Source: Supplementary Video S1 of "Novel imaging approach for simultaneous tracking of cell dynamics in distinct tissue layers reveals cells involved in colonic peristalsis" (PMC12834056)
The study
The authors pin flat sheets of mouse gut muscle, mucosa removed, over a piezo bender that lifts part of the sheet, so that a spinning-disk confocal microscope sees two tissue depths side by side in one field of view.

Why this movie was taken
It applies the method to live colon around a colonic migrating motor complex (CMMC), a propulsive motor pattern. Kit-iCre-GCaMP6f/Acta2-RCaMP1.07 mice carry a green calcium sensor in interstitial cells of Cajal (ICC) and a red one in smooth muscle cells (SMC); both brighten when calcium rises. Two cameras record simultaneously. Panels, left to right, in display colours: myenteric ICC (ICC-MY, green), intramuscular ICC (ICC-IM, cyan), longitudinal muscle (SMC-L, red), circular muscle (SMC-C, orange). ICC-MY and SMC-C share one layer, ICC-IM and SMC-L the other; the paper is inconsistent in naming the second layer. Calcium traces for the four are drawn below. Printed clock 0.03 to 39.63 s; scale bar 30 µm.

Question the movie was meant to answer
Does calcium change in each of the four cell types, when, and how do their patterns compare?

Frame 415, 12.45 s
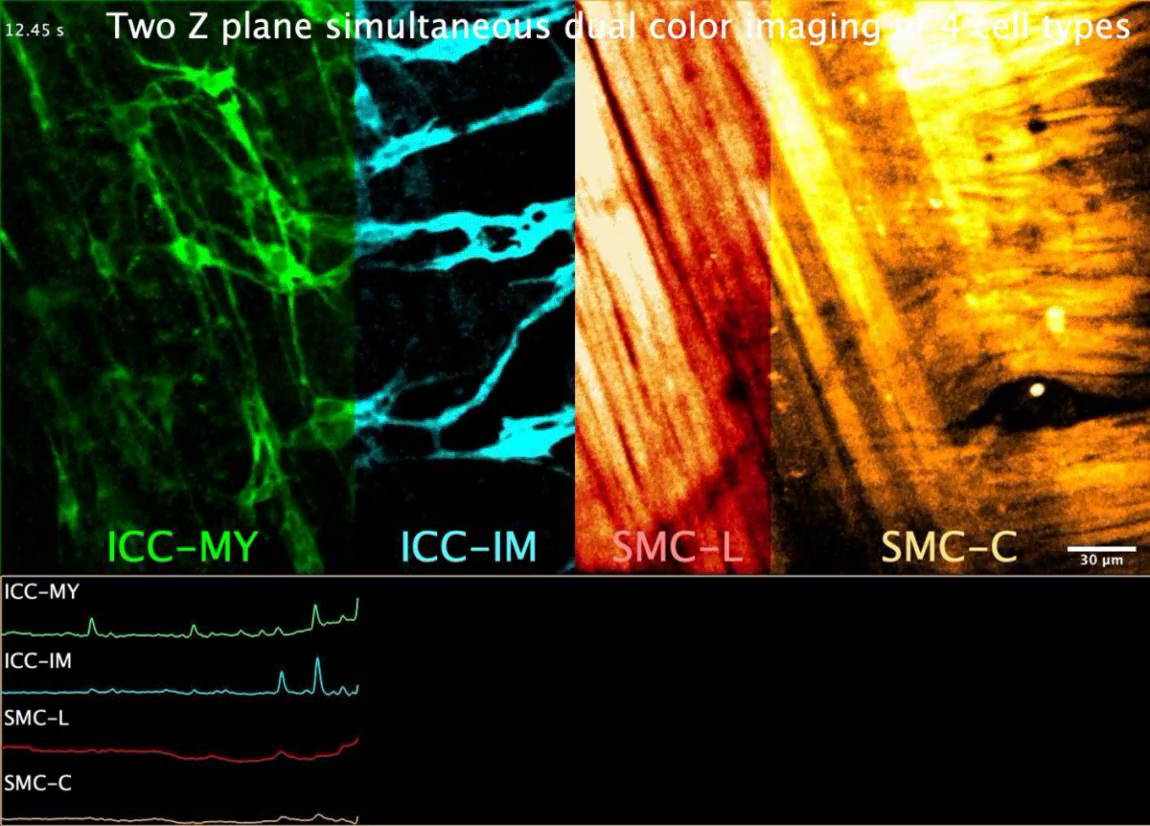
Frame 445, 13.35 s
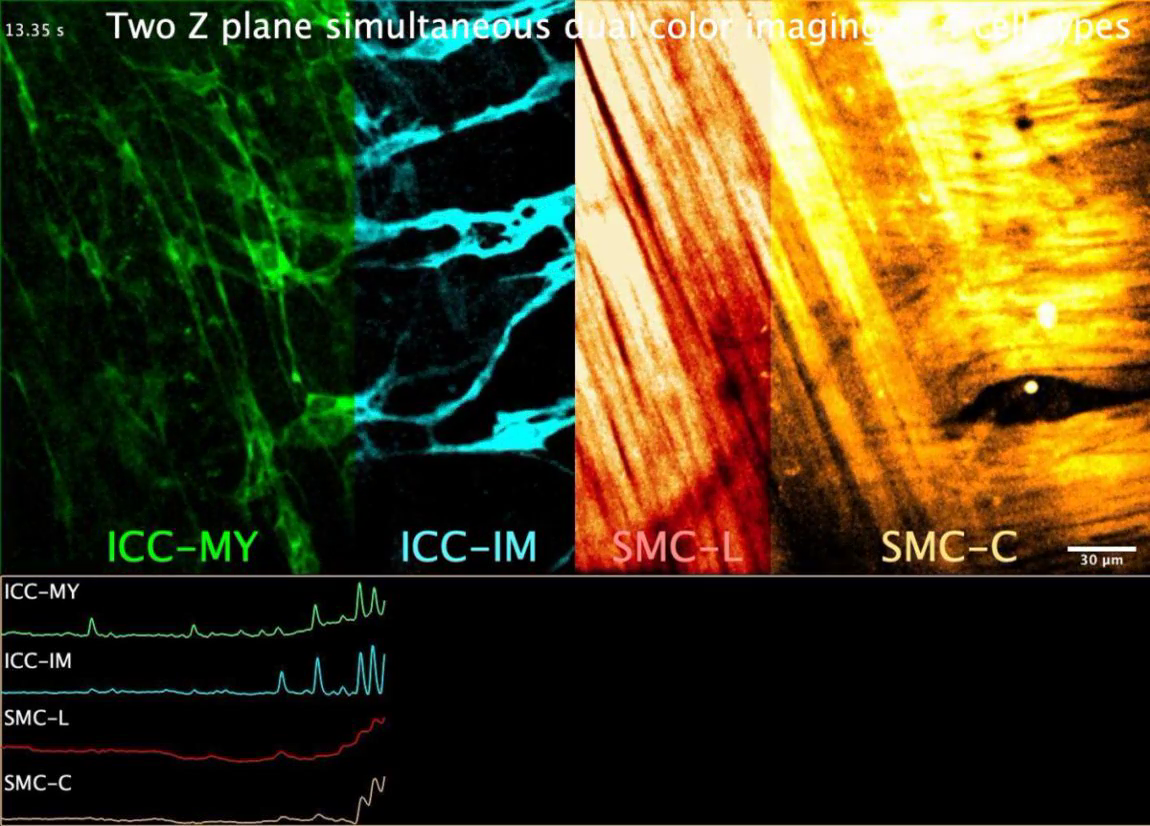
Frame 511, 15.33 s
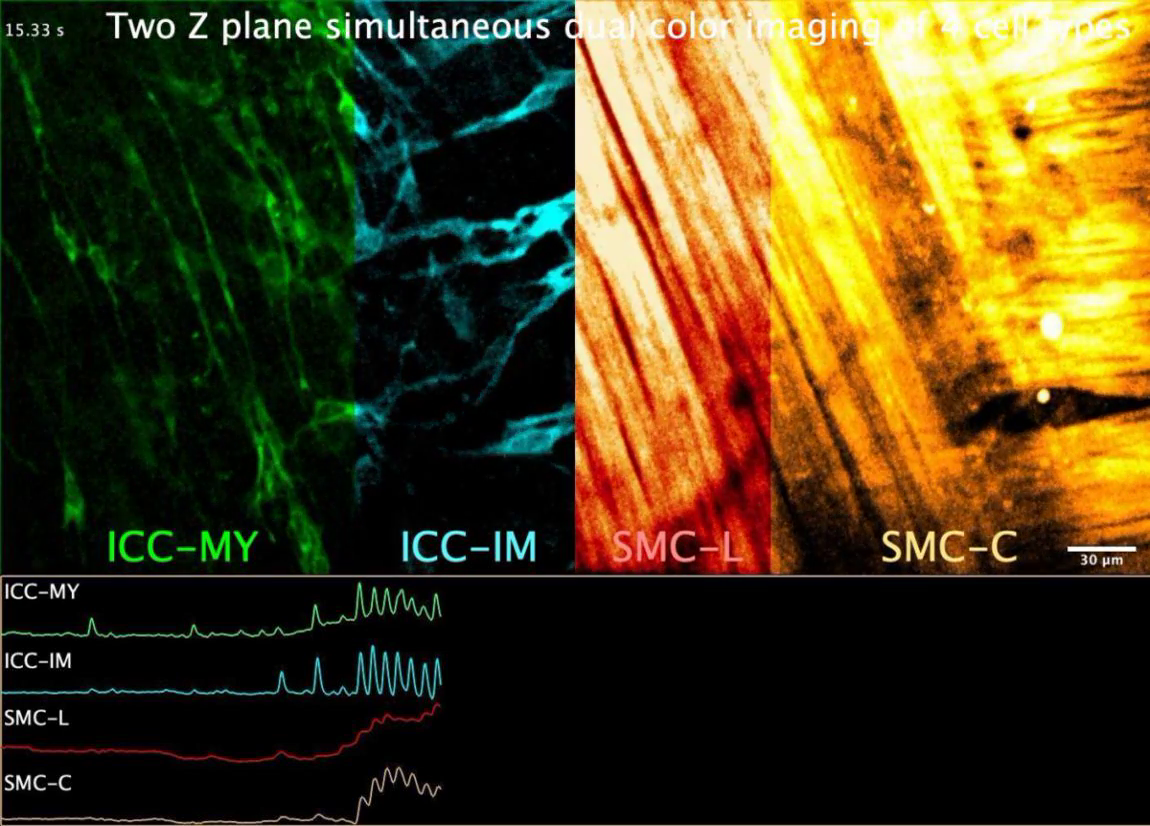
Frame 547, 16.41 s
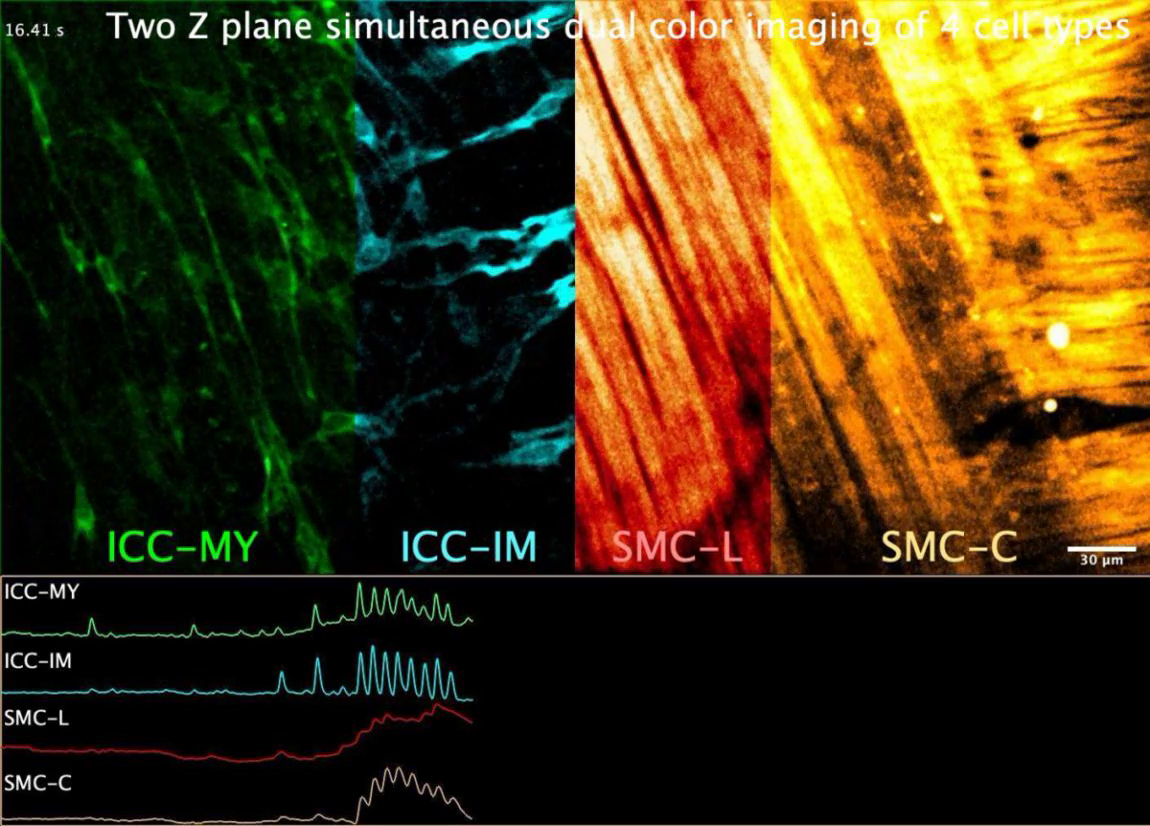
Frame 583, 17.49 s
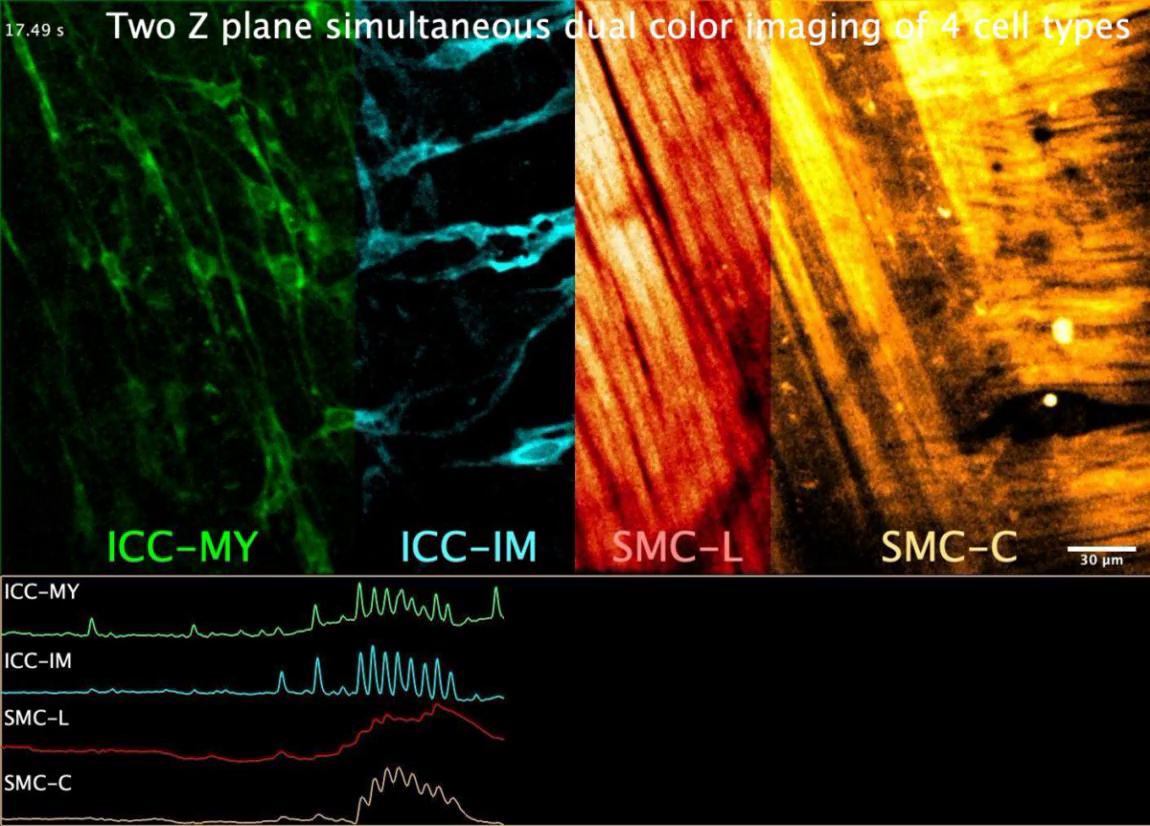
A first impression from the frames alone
A discrete oval RCaMP-bright body lights up in the complex and seems to stay bright after neighbouring circular fibers recover. Seen: the body is two-lobed and moderately bright before the complex and at 12.27 s. It brightens by 12.45 s with little tissue movement, is a near-saturated single oval from 13.35 s to about 17 s, is still very bright at 17.49 s, and fades by about 18.8 s. The circular trace is near baseline by about 16.5 s. Inference: it may be a differently handled Acta2-expressing cell, such as a mural cell, a rounded or damaged myocyte with slow clearance, or an interstitial myofibroblast-like cell. The notes do not mention it. Tissue movement could have kept it in better focus, so the fast onset is more secure than the slow decay.

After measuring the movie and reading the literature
Bright spot mostly brightens with its neighbouring muscle
A small bright oval body in contracting gut muscle seemed to switch on and stay on after the muscle recovered, but its brightness mostly rises and falls with the muscle touching it, and display saturation exaggerates the rest.

During a colonic motor complex, a small oval body in the circular muscle appears to flare abruptly and stay lit after the fibres relax. If true, it might mark a cell that handles calcium differently. There is one body, one complex and one movie, so nothing can be repeated.

First, what failed. A focus test did not support the idea that movement sharpens the body: its edges are no crisper when it is brighter. No calcium-insensitive label, depth series or raw data exists.

The body is real: two-lobed, about 8 by 12 µm, and visible at rest in the paper's Figure 5A. It turns near-white during the complex and dims by about 19-21 s.

Its onset is not sudden. Brightness rises from 171 to about 307 between 8.5 and 12.3 s, before the circular fibres fire, while the tissue shifts, and the touching muscle brightens with it (r=0.99). When the fibres fire at 12.45 s the body gains 47-49 units. Of 91 nearby patches, 30 gain at least as much. Fibre light spilling over the body and an ordinary response of its own both fit; I cannot separate them, because fibre steps barely depend on starting level.

Its recovery is largely that of the adjacent muscle. The printed circular trace is near baseline by about 16.5 s, but the ring around the body is still 1.74 times its 23.5 s level at 17.45 s, against 1.75 for the body's peak and 1.95 for its median. From then, half-times are 1.75 s for the body and 2.20 s for the ring. The body-to-ring ratio is 2.32 before and 2.35 after the complex.

Some evidence runs the other way. At 17.8-18.6 s the body's median is 1.12 times its 12 s level, and only 6 of 91 patches reach that. Between 13 and 17.1 s the body is clipped by the display, which makes a plateau and merges its lobes, so a small lingering signal could hide there.

The best reading, about 70% likely, is a bright body sharing slow brightness changes with adjacent muscle, with fibre light added and clipping on top. The source of the shared change is untested. An ordinary muscle-like response gets about 20%, slow clearance about 8%.

The paper does not mention the body and describes no motion stabilisation. The same laboratory, with the same mouse, has written that contraction artefacts plague such imaging. Unsaturated raw data, as the first reader proposed, would settle it.

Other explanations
(1) An ordinary RCaMP-bright smooth muscle or mural cell responding like its neighbours. For: equal absolute step. In 91 patches the step depends little on starting level (slope 0.09, r=0.28), so my proportional-response argument does not exclude this. Against: none decisive. About 20%; it too makes the finding ordinary.
(2) An Acta2-RCaMP cell with slow calcium clearance. For: the 17.8-18.6 s excess (body median 1.12x, matched by 6 of 91 patches) and clipping over 13-17 s. Against: ratio to ring unchanged before and after, half-time no longer than the ring's, and a rise before the complex. About 8%.
(3) Display saturation alone. Rejected: unsaturated values rise from 171 to about 307 before clipping.
(4) A constant offset of light from overlying longitudinal muscle as the whole slow rise. Against: body minus ring itself grows from about 100 to 170. About 2%.

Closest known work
PMC7806270 (opened, passages) is the nearest paper: same group, same Kit-iCre-GCaMP6f/Acta2-RCaMP1.07 mouse colon. It says movement artefacts from muscle contractions plague high-resolution calcium imaging in smooth muscle, uses detached submucosa to avoid them, plots displacement and motion-stabilises movies. Same: the confound. Different: the passages read describe no bright oval body. Left as new: only this one unlabelled body, with no established function. PMC8771564 (not opened, search abstract): ratiometric imaging in zebrafish heart, ratioing cancelled motion artefacts. PMC12162169 (not opened, search abstract): immune-cell autofluorescence, a possible but untested identity. None of the searches returned a slow-clearing RCaMP body.

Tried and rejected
Better focus, by edge sharpness of the body: not supported (r=-0.33 with brightness).
Position or vignetting alone: before 8 s brightness correlates with x at +0.79, opposite to -0.94 at 8.5-12.2 s, and the same x gives a brighter body afterwards.
Proportional-response test (predicted median 369, reached 325): dropped as decisive, because fibre steps hardly scale with level; all 91 patches had a larger step ratio than the body.
Dot in the gap as a standard: saturated throughout.
Green-camera counterpart at the mirrored position: no obvious body, but registration failed during the complex (motion r=0.40), so uninformative.
High-pass body-against-ring slopes: 0.71 at 9-12.3 s, 1.65 at 22-40 s, 2.01 and 2.09 in quiet windows, correlations 0.57-0.76; noisy and not relied on.

